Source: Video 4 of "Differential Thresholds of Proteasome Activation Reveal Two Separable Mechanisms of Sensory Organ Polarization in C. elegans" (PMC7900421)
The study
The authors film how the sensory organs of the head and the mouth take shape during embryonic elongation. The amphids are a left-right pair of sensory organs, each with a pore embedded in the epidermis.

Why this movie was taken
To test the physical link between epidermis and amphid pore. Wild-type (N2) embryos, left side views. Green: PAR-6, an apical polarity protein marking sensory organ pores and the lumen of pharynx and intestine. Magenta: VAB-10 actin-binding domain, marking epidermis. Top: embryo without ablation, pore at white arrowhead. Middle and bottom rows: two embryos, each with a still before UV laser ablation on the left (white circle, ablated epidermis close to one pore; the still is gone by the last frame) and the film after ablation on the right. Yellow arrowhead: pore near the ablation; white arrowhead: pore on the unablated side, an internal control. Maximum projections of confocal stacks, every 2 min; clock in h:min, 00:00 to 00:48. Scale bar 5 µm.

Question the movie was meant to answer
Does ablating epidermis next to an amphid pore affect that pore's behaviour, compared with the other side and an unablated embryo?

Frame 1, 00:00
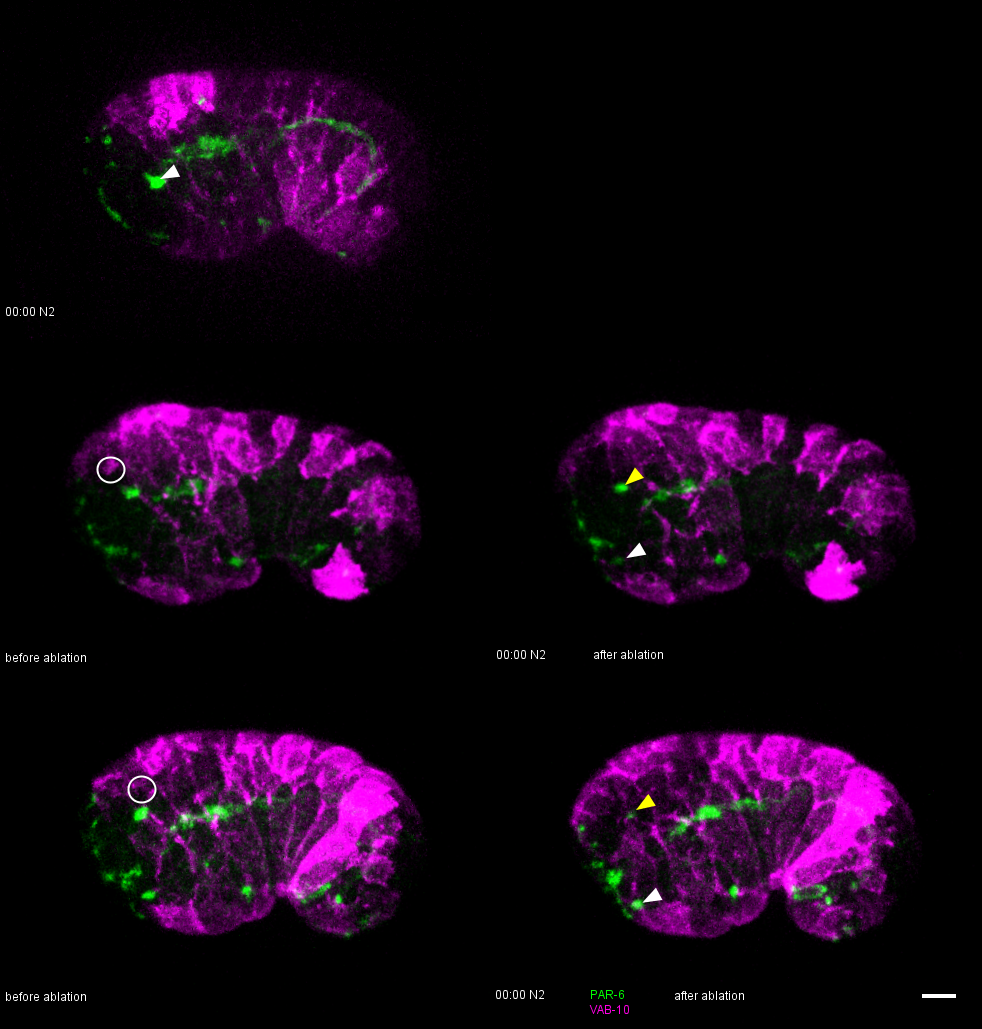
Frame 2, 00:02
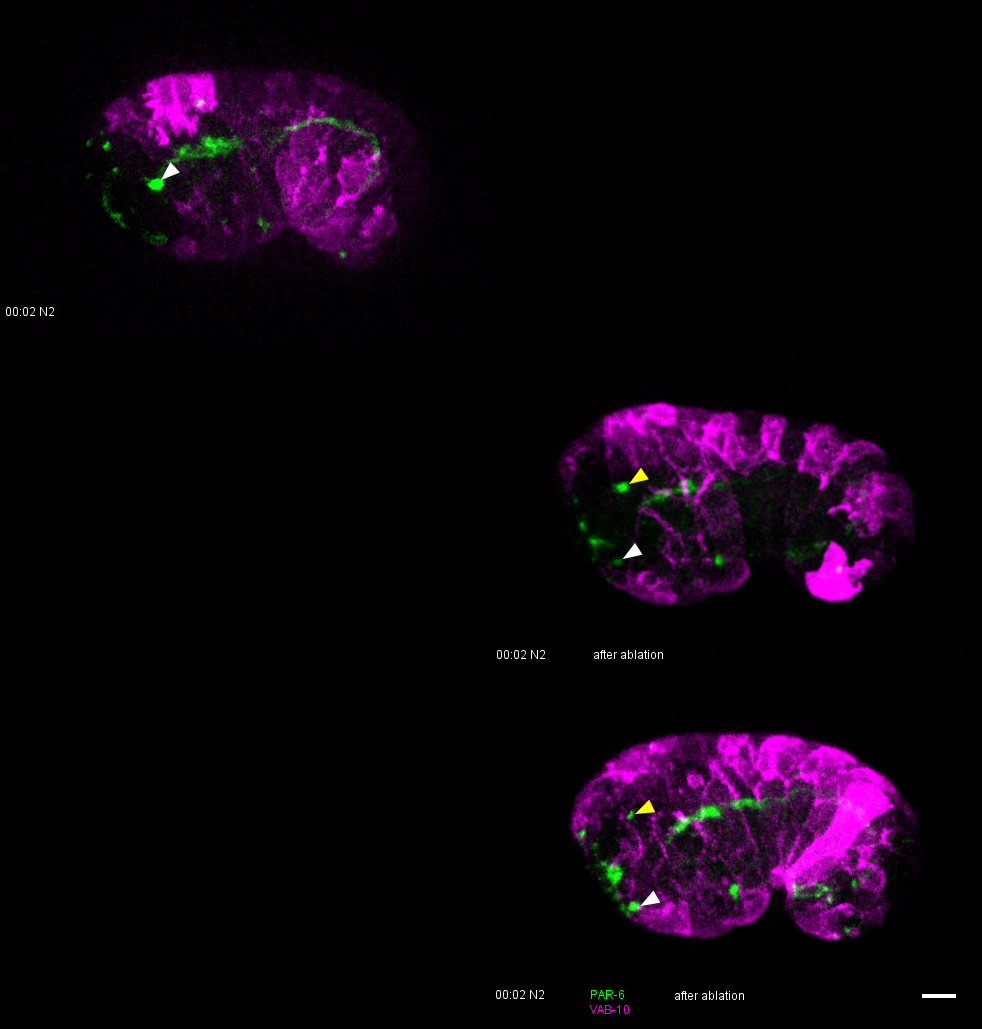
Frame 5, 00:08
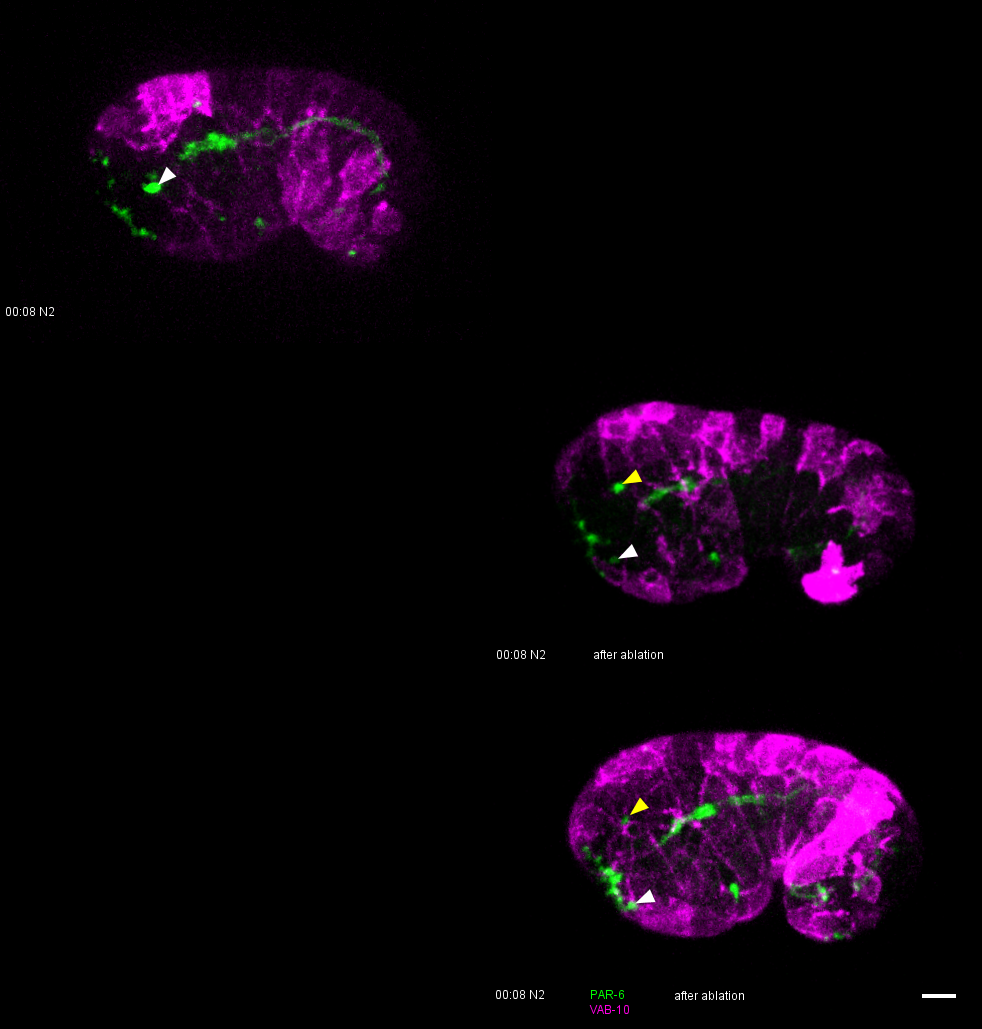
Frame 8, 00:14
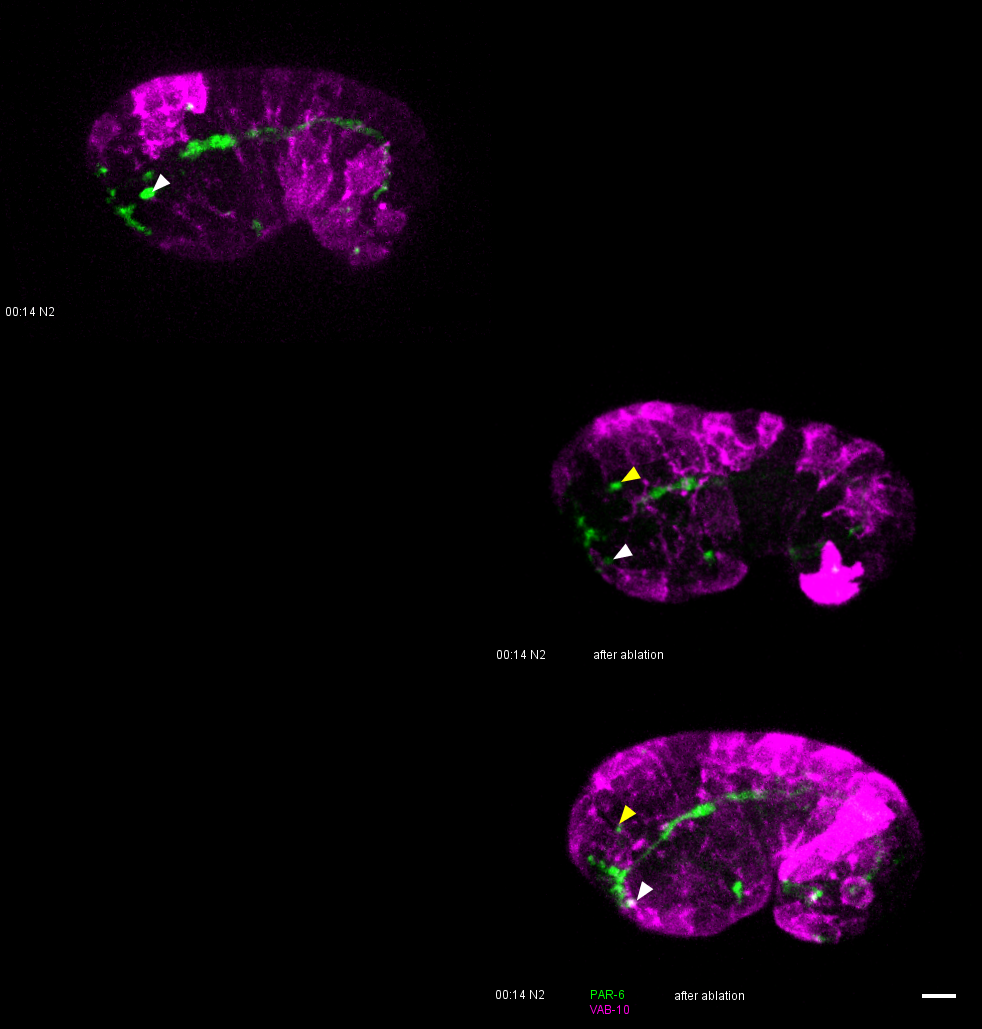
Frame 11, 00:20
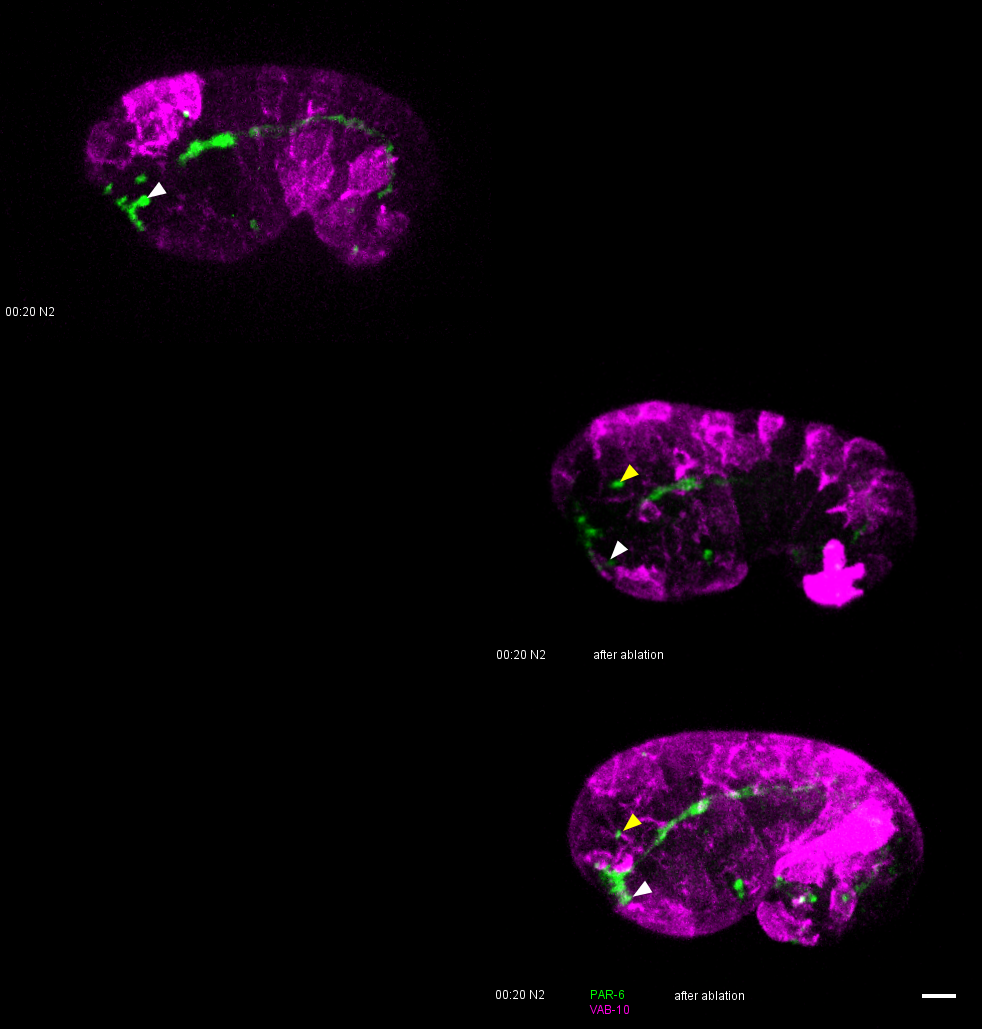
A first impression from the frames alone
A wound-side pore travels about as far as a normal pore but never joins the mouth cluster, hinting that carriage and final docking can be separated. Seen: the faint pore moves roughly 5 µm forward and ventrally, fastest around 00:08-00:14, creeps again until about 00:32, then nearly stops about 4 µm from the cluster centre. The unablated pore covers a similar path and is absorbed into the patch by 00:32. Known: amphid tips are reported to be towed by the leading head epidermis. Inference: a simple loss of towing predicts little movement, so there may be a long carriage phase that survives this wound and a last step of capture that needs intact local epidermis. Incomplete ablation or deformation of the head is the simpler alternative.

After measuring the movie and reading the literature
Laser-damaged pore nears the mouth, never arrives
In one laser-wounded worm embryo a sensory pore that lost most of its marker signal still slid about 5 µm in the image but stopped short of the mouth; the paper already plots such partial approach, and this movie cannot tell carrying by the skin from drift with the turning head.

During head closure the two amphid pores of the worm embryo are drawn to the future mouth, reportedly by the leading epidermis. The first reader saw one pore beside a laser wound move about as far as a normal pore without joining the mouth cluster, and proposed that carriage and docking are separate.

What could not be tested comes first. The movie is a 2D projection, so head rotation cannot be removed, and there are no graded or timed wounds. I tried subtracting local tissue motion. It left 2.5 µm for the wounded pore, against 2.1 µm for a normal pore, 3.9 µm for the opposite pore and 0.8 µm for the arrested pore in the middle embryo. This does not support pure drift, so I withdrew that stronger conclusion.

The movement is real in 1 of 2 ablated embryos. The pore shifts 5.3 µm and stops about 3-3.7 µm from the cluster centre; jitter is 0.1 µm. The middle pore moves 1.9 µm in 48 min.

Three points weaken the two-step reading. The wounded pore began 9.9 µm from the cluster, the opposite one 4.6 µm, so an equal path is not equal progress. The pore lost 84% of its PAR-6 signal between the before still and the first frame while neighbouring pores kept theirs, so this is not a clean test of epidermal loss; damage and bleaching are not distinguished, though nothing recovers. And speed shows two bouts and a stop, not a fast carriage phase followed by failed capture.

In the paper's pore-ablation movie (n = 1) a remnant closes 6.4 µm without docking, with tip to neuron-mass distance going only from about 7.4 to 8.6 µm. Against drift there, the neuron mass moves only about half as far as the tip. Fig 4D (n = 5) shows ablated pores nearing the mouth with flat dendrite length. Shared head motion can therefore mimic carriage, but its share in our embryo is unknown.

The partial approach is already plotted: Fig 2D (n = 4) goes from about 15 to 8.5% of embryo length, and this embryo is at 8.3% at 30 min. The text says movement "stops", stronger than its plot. Fan et al. already report partial extension and, separately, later loss of anchoring.

I put drift mainly at 45%, residual towing mainly at 40%, a separate capture step at 8% and a wrong spot at 7%. Left over is a caveat: in this embryo the laser appears to have affected the pore itself as well as the epidermis.

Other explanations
1. Drift with the head, mainly: 45%. Evidence above; control in a check does not support it as the sole cause.
2. Residual towing, graded with the damage: 40%. For: local-subtracted movement like that of a normal pore; Fig 2D mean falls from about 15 to 8.5% of embryo length, n = 4, wide bars; this embryo 8.3% and the middle 14.3% at 30 min; partial extension with partial attachment or migration is known. Against: the embryo with 84% pore loss moved more than the one with 25% loss, so movement does not fall with pore damage in these two; in Fig 2C the outlined front is ahead of the pore at 8-18 min.
3. Separate carriage and capture steps: 8%. For: near-normal path and residual, then a stop beside the cluster. Against: speed is not two-phase; the middle pore hardly moves; the pore itself lost most signal; the path to cover was double. A slow carriage phase that ran out of time predicts the same stop.
4. The spot is a different PAR-6 structure near the lost pore: 7%. It sits at the pore's former place and is continuous over 25 frames, but identity through the laser cannot be proved.

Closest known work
PMC7900421 (source, opened): same embryo and the partial approach plotted; differs in calling it arrest.
PMC6400498 (Fan et al. 2019, opened, passages; the nearest other paper): amphid tips are carried by the leading epidermis; in 29 of 79 moderate elt-1 RNAi embryos partial migration gives tips stopping part-way; 4 of 88 dyf-7 embryos have one amphid extending partially, while 84 of 88 reach the sensory depression and detach later, so arrival and later anchoring are already genetically separable. Differs: genetics instead of a wound, and later detachment instead of failed arrival.
PMC11151937 (review, opened, passages): retrograde extension and amphid attachment to skin; no wound experiment in the passages read.
Low et al. 2019: cited in these papers, not found in the search, not checked.
Left as new: only the 84% signal loss in one embryo, a caveat and not a mechanism.

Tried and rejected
- My first conclusion, that drift explains most of the path (70%), was withdrawn after the control in a check: a normal pore gives the same residual.
- Two-phase speed: two bouts and a stop.
- Single rigid head frame: patches disagree; pharynx moves opposite to the dorsal head.
- Middle embryo's non-ablated pore: too faint after about frame 9.
- Fixed final mouth point instead of moving cluster: bottom 8.6 to 3.5 µm, middle 7.3 to 6.6 µm; same contrast.

